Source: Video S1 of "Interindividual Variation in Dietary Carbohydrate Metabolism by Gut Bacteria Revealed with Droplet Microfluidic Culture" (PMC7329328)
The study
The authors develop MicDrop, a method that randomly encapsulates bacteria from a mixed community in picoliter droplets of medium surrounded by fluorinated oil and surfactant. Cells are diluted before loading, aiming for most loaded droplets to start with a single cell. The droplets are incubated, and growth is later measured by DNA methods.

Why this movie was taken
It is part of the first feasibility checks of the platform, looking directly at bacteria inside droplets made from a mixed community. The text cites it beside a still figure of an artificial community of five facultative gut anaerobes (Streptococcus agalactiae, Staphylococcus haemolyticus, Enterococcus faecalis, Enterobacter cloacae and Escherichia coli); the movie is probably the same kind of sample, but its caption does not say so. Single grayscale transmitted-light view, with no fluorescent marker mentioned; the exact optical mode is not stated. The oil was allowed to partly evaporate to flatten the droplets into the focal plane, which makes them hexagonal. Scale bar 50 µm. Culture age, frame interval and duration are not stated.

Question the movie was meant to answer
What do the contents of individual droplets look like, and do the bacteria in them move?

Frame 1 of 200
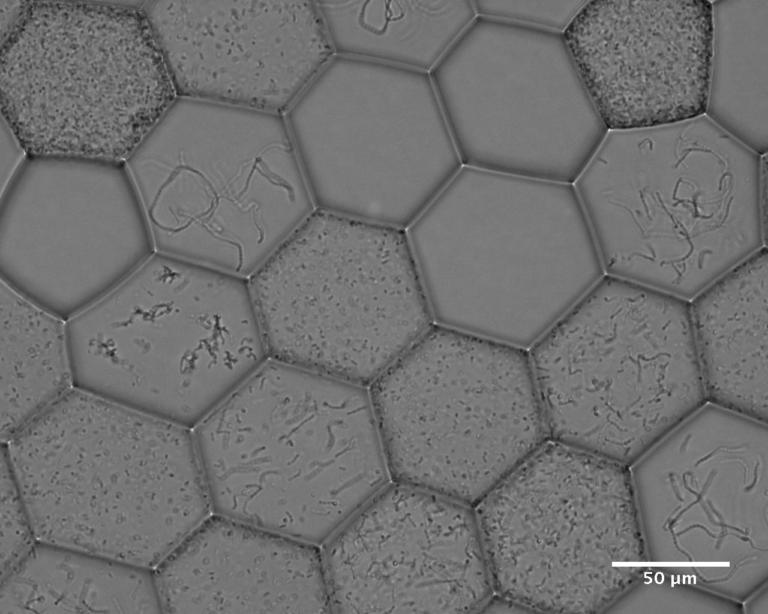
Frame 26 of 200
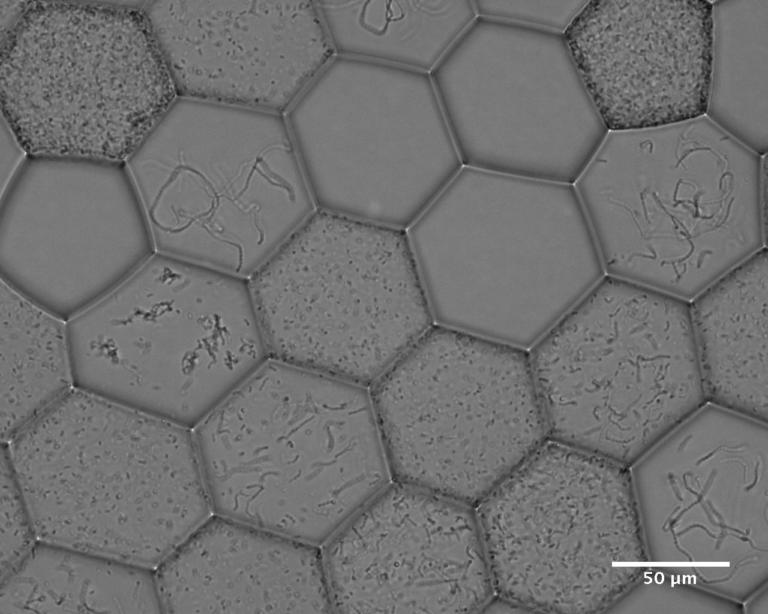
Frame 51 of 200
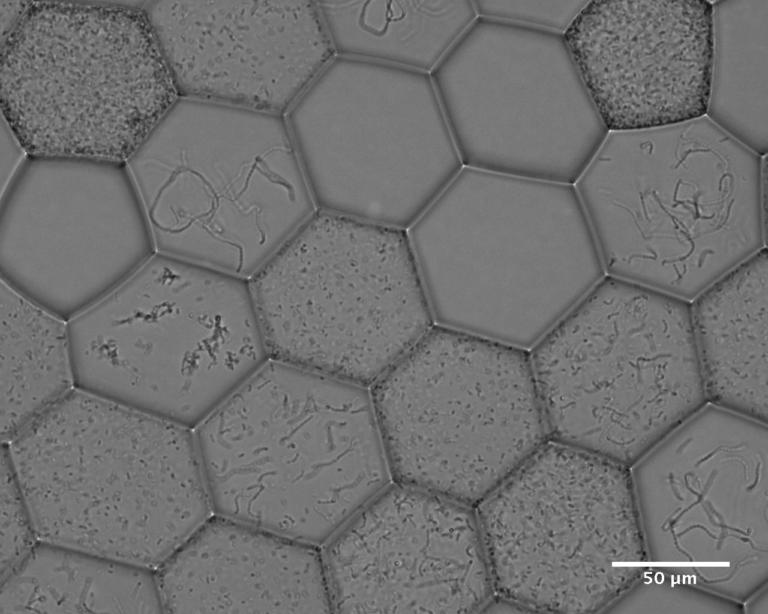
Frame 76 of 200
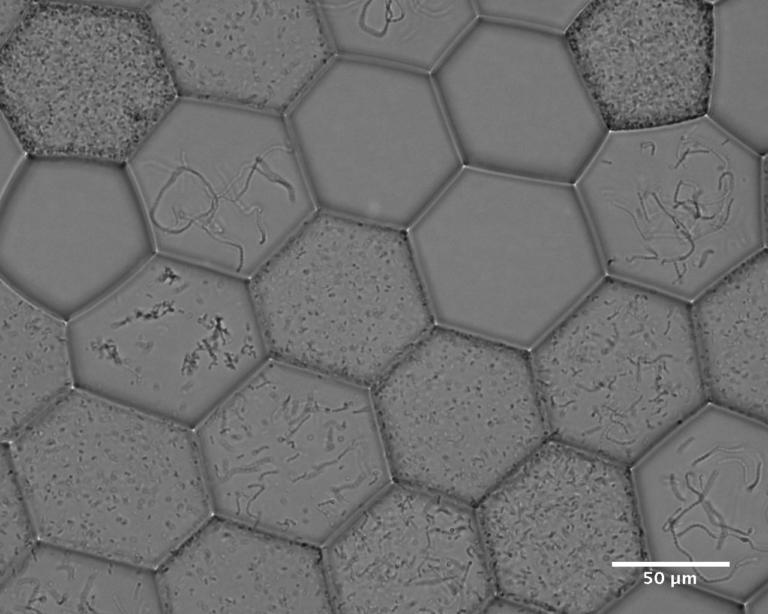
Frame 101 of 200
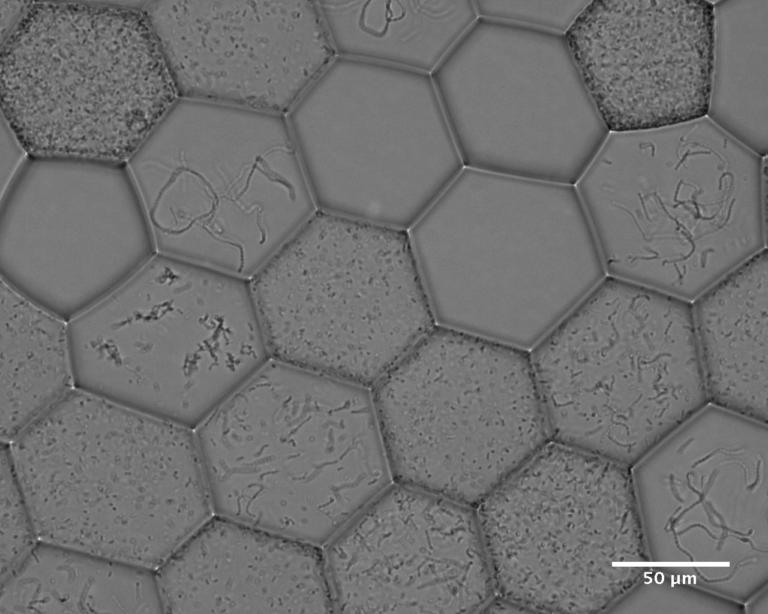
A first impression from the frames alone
A diffuse border patch resolves into a compact, branched-looking body inside a fast-mixing population, possibly a second, clumping founder. Frames: a vague dark patch sits by this border from the start, looks rounded or ring-like near frame 101, and from about frame 154 to 188 is a sharp, compact body with short projections, set slightly inward from the rim. Surrounding cells reshuffle within a few frames. Its contrast and jagged outline in frames 165-182 resemble the small branching clumps in the nearby clump droplet. Inference: it may be a small colony of a clumping strain that shares the droplet with a dispersed strain, rather than an aggregate of the dispersed cells. It may also simply have turned or moved into focus. In either case a cohesive body remains in one place in a population that otherwise mixes quickly.

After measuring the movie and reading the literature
Small branched clump jostled in a crowded droplet
In one droplet packed with fast-reshuffling bacteria, a single branched clump about 8 to 10 micrometres long stays together throughout the movie while it shifts and turns; the movie cannot tell whether it is a second strain.

The deciding test, a strain label or z-stack, cannot be run on this movie, so the identity of the clump stays open. What can be shown is narrower: in one droplet of about 26, and in one of the two very dense ones, a small branched body persists in a population that reshuffles.

The body is real. Ten-frame averages blur the swarming cells and leave it visible in all 20 blocks; an automatic detector found it in 19, though it also fired at dark rim corners. Its image still correlates at 0.55 after ten frames, while sixty boxes of ordinary cells average 0.04 and never exceed 0.10. A clump in the clump droplet, the positive control, gives 0.87.

Two parts of the first description fail. The body does not slowly resolve: it is branched in the first twenty frames, with a modest rise in sharpness in the last forty, when it stands clear of the rim. Nor does it remain in place: two trackers give a net shift of 4.4 to 5.7 micrometres. It moves much more than two clumps in the clump droplet. Jostling by neighbours is a reasonable inference, since bacteria push beads in this way, but those clumps may be stuck and the frame interval is unknown.

Is it a second founder? Darkness and outline overlap those of four clumps nearby, but its branches are wider, 1.6-1.9 against 1.1-1.5 micrometres, which speaks against a match unless blur explains it. The other dense droplet has the same texture and no such body, but that is a single comparison. Five droplets of 26 are clearly empty and two more probably are. Under Poisson loading, roughly 52-61% of loaded droplets would then have two or more founders (and my arithmetic for seven). Mixed droplets are expected here, yet that does not show this one is mixed. I lower the second founder to 42%, with self-aggregation at 35% and a clump or debris loaded at the start at 21%.

The paper's Fig. 1B is this same field, with the patch visible and unremarked; the text cites it for segregation of clonal populations. The field appears more heavily loaded than the stated working range. That caution covers this image only. Nearest in print, PMC12612114 images a dispersed and an aggregating species together in droplets. What is left is one more, unlabelled, possible instance.

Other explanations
1. Aggregate of the dispersed strain itself (about 35%). For: autoaggregation is widespread (PMC6605025, abstract only); branch width differs from the clump droplet. Against: absent from the one texture-matched dense droplet.
2. Clump or debris carried in at loading (about 21%). For: the authors filtered multicell clumps from microbiota suspensions in the prebiotic assay; the body is already present in frame 1. Against: branching and darkness resemble bacterial clumps in the same field.
3. Interface contrast, focus artefact or chance overlap (about 2%). For: rim corners do give persistent dark blobs and one rim box correlates at 0.33. Against: this body moves off the rim and is followed by two trackers.
Separately, assembly or growth during the movie is unlikely to contribute (under 5%): already branched in frames 1-20; the tracker's area increase is confounded by the rim cut.

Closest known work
Nearest: PMC12612114 (opened, passages): label-free brightfield co-cultures of P. aeruginosa and S. aureus in about 11-12 pl droplets, with S. aureus often in grape-like aggregates. Same: two morphologies told apart by shape in one droplet. Differs: intended co-culture of known species. Left as new: only this one unlabelled instance, in a droplet of an image presented as clonal segregation.
PMC3045426 (opened, passages): strains co-encapsulate independently by Poisson statistics. Same: mixed droplets expected. Differs: fluorescent strains; no clump in the passages read.
PMC11509676 (opened, passages): beads in motile bacteria diffuse far above thermal rates. Differs: beads at an air-water interface.
PMC7329328 (opened, passages; source): same field in Fig. 1B, clump unremarked.
PMC6605025 (not opened; abstract): autoaggregation is widespread.

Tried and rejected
Focus or interface artefact: rejected by motion off the rim and by two trackers against 60 and 12 null positions. Steady sharpening: only a modest late rise. Stationary body: rejected, 4.4-5.7 um net. Matching the body to the clump droplet by shape: mixed, width fails. Percentile darkness across droplets: useless, rims dominate. Depth-corrected detector: false positives at rim corners. Thermal diffusion comparison: impossible without a frame interval. Mixed morphologies in other droplets look suggestive, but one strain can give chains and singles, so I do not count them. Two searches on mixed or coaggregating species gave no direct match.

